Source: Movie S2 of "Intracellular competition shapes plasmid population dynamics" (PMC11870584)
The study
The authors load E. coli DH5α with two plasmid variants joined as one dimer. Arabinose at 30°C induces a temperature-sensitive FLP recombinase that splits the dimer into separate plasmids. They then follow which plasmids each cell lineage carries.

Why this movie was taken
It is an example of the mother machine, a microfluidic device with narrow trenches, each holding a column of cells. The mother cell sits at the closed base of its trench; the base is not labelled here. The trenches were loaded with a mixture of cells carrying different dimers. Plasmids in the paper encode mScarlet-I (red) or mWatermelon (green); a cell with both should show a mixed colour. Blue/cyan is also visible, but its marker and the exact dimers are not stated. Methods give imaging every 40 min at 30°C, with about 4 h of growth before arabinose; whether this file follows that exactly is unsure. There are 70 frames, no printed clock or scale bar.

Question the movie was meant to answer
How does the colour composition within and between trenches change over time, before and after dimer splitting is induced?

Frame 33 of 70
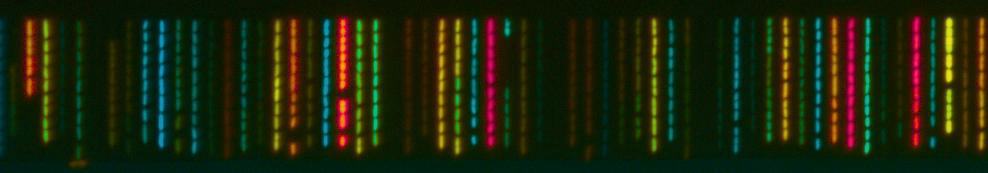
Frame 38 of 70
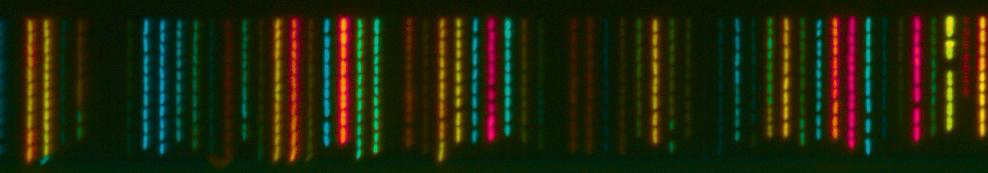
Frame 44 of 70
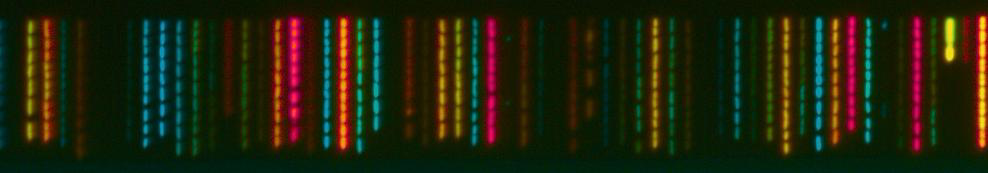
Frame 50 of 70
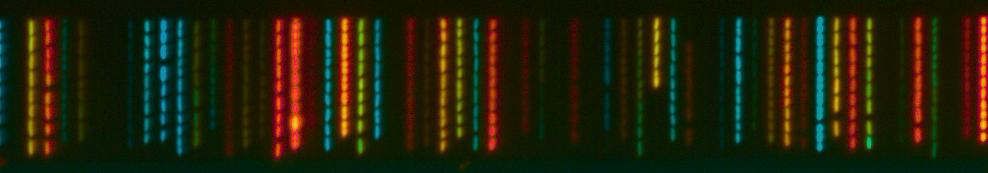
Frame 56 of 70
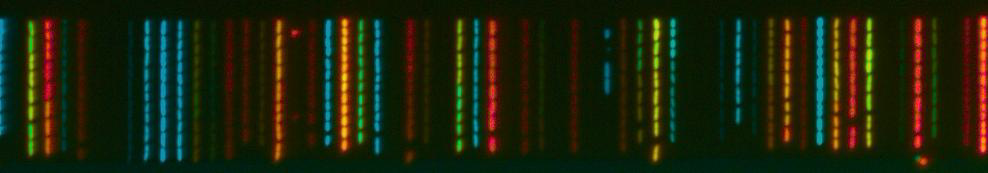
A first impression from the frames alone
Base lineages swing almost to one plasmid and then come back: large drift without absorption. Seen: this family goes from balanced to strongly mWatermelon-rich, close to the pure end around frame 42. It returns to a clearly mixed state around frames 50-56, then swings back toward mWatermelon by about frame 62. Each shift starts at the base. A second family makes several smaller swings without fixing, and a third family just left of the same mScarlet-I-only trench becomes strongly mScarlet-I-rich near frame 38, then mixed again by about frame 50. Established: under neutral partitioning, swings this large and fast need few effective segregating units, which should also lead quickly to loss of one variant. Inference: large swings without fixation could mean the minority is resupplied by remaining unsplit dimers or by plasmids re-fused by FLP, which can also join sites. The rare plasmid could also have an advantage, or the reporter ratio could be varying more than the copy ratio.

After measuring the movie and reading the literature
A nearly lost plasmid rebounds in one lineage
In one of 16 bacterial lineages the red plasmid fell almost to nothing, recovered to about 40% of the mix and fell again; no single model tested, random sharing or resupply from joined plasmids, explained both that swing and how slowly the other lineages lost a plasmid.

Each trench holds one lineage: at every division the base cell keeps some plasmids and passes the rest outward. Two interchangeable plasmids should wander in frequency until one is lost.

First, the tests that went against a simple answer. No neutral model with one constant copy number gave both the largest swing and the observed persistence: 0 to 0.1% of simulated sets, or 0.3-3% with loosened limits. Models with dimers or slowly splitting heterodimers did no better. Copy number and dimers cannot be measured from this movie.

What is seen is firm. In 1 of 16 balanced bright lineages, beside the right-hand red-only trench, red falls from 0.5 to about 0.065 by frames 38-45, rises to 0.40 by frames 50-51 and is near 0.10 by frame 63. Changes start at the base and move outward, so they are inherited, and the neighbouring trench shows no matching change. At its lowest, red is indistinguishable from background. Moderate reversals of at least 0.25 occur in 4 of 16, including the third named family; the second family's are smaller. The one balanced lineage that truly reached the green reference level stayed there.

Those moderate reversals need no special cause: neutral drift predicts 2-7 lineages of 16 at 40 copies, or 0-5 at 80. There is no detectable pull back toward balance, as resupply would predict. The inference that swings without loss imply resupply is therefore unsupported, though the paper does report about 5% re-dimerisation. A hidden dimer pool in this one cell is not excluded.

The extreme lineage remains awkward. Forty copies make it rare but possible, yet predict faster loss than seen (relative heteroplasmy 0.67, bootstrap 0.49-0.83); eighty fit persistence but make the swing rarer still. It was picked as the most extreme, colours are compressed near the ends, and the division rate is inferred. I favour chance, at about even odds; a brief bottleneck is the next candidate, but brightness does not consistently support it.

The paper plots fixed fractions and half-life (Figs 2G, 2J, 3C, 4C, S5C) and notes that simple models lose heteroplasmy too quickly, but no individual lineages. Movies S3 and S4 lack lineage identity, so repetition is untestable here. What is new is a description of reversals and one rebound. The authors' raw lineage traces, with copy-number and dimer assays, would decide the cause.

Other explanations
1. Resupply from unsplit or re-fused dimers, ~12%. For: re-dimerisation is real, about 5% of plasmids; persistence exceeds N=40. Against: no restoring slope; random dimers at 5% or 50% leave the double swing at 1-2% of sets; a 20% block of slowly splitting heterodimers gives 0.7-0.8% and no joint match; bulk heterodimers fall fast to the random-pairing level and the gel shows efficient splitting at 2 h. Dimers were not measured in x868.
2. Brief copy-number bottleneck or clustered inheritance, ~18%. For: 0.07 to 0.40 in 6 frames (~4 divisions). Against: brightness gives no consistent link (median per-lineage rho -0.005; a weak pooled rho of -0.12 is in the expected direction, but points overlap); varied copy number did not raise the double swing above 3%. Copy number was not measured.
3. Selection for the rare plasmid, ~4%. Against: flat slope; the paper's fixed red advantage cannot explain return to green.
4. Reporter ratio changing without plasmids, ~8%. Against: inherited by daughters for many divisions and only in single trenches. No copy assay exists.
5. Colour-scale or display artefact making x868 look larger, ~8%. Spill-over and frame-wide flips are excluded, but compressed colours leave the minimum uncertain.

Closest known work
Nearest: PMC11870584 (source, opened): same system; neutral drift, long coexistence, re-dimerisation and its finding that simple replication models lose heteroplasmy too fast. Left as new: individual reversals and one rebound from near-loss.
PMC11574196 (opened passages): two fluorescent mtDNA variants in yeast lineages, drift by partitioning; organelle DNA, up to six generations.
PMC7500096 (opened passages): competing plasmids maintained by fusion; population level, no FLP.
PMC11799102 (opened passages): theory of heterozygosity loss and cointegrates; no lineage data.

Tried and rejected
Neighbour spill-over. Colour flips (pure-red trenches only). Restoring pull (not found). Random dimers 5% and 50%. Slowly splitting heterodimers. Later splitting, frames 17-19 (no joint match). Varied copy number and equal partition (double swing 1-3%). Division rate 0.92 (strict swing 2.3% at N=40, no joint match; 2.5%). Loss of trenches as cause of high heteroplasmy (0.68 with lost lineages carried forward). Brightness-linked bottleneck. Heavy tails: excess kurtosis 4.1, 4.9 without x868 alone, 0.56 without x868 and the two end-jump lineages, so it came from end jumps.

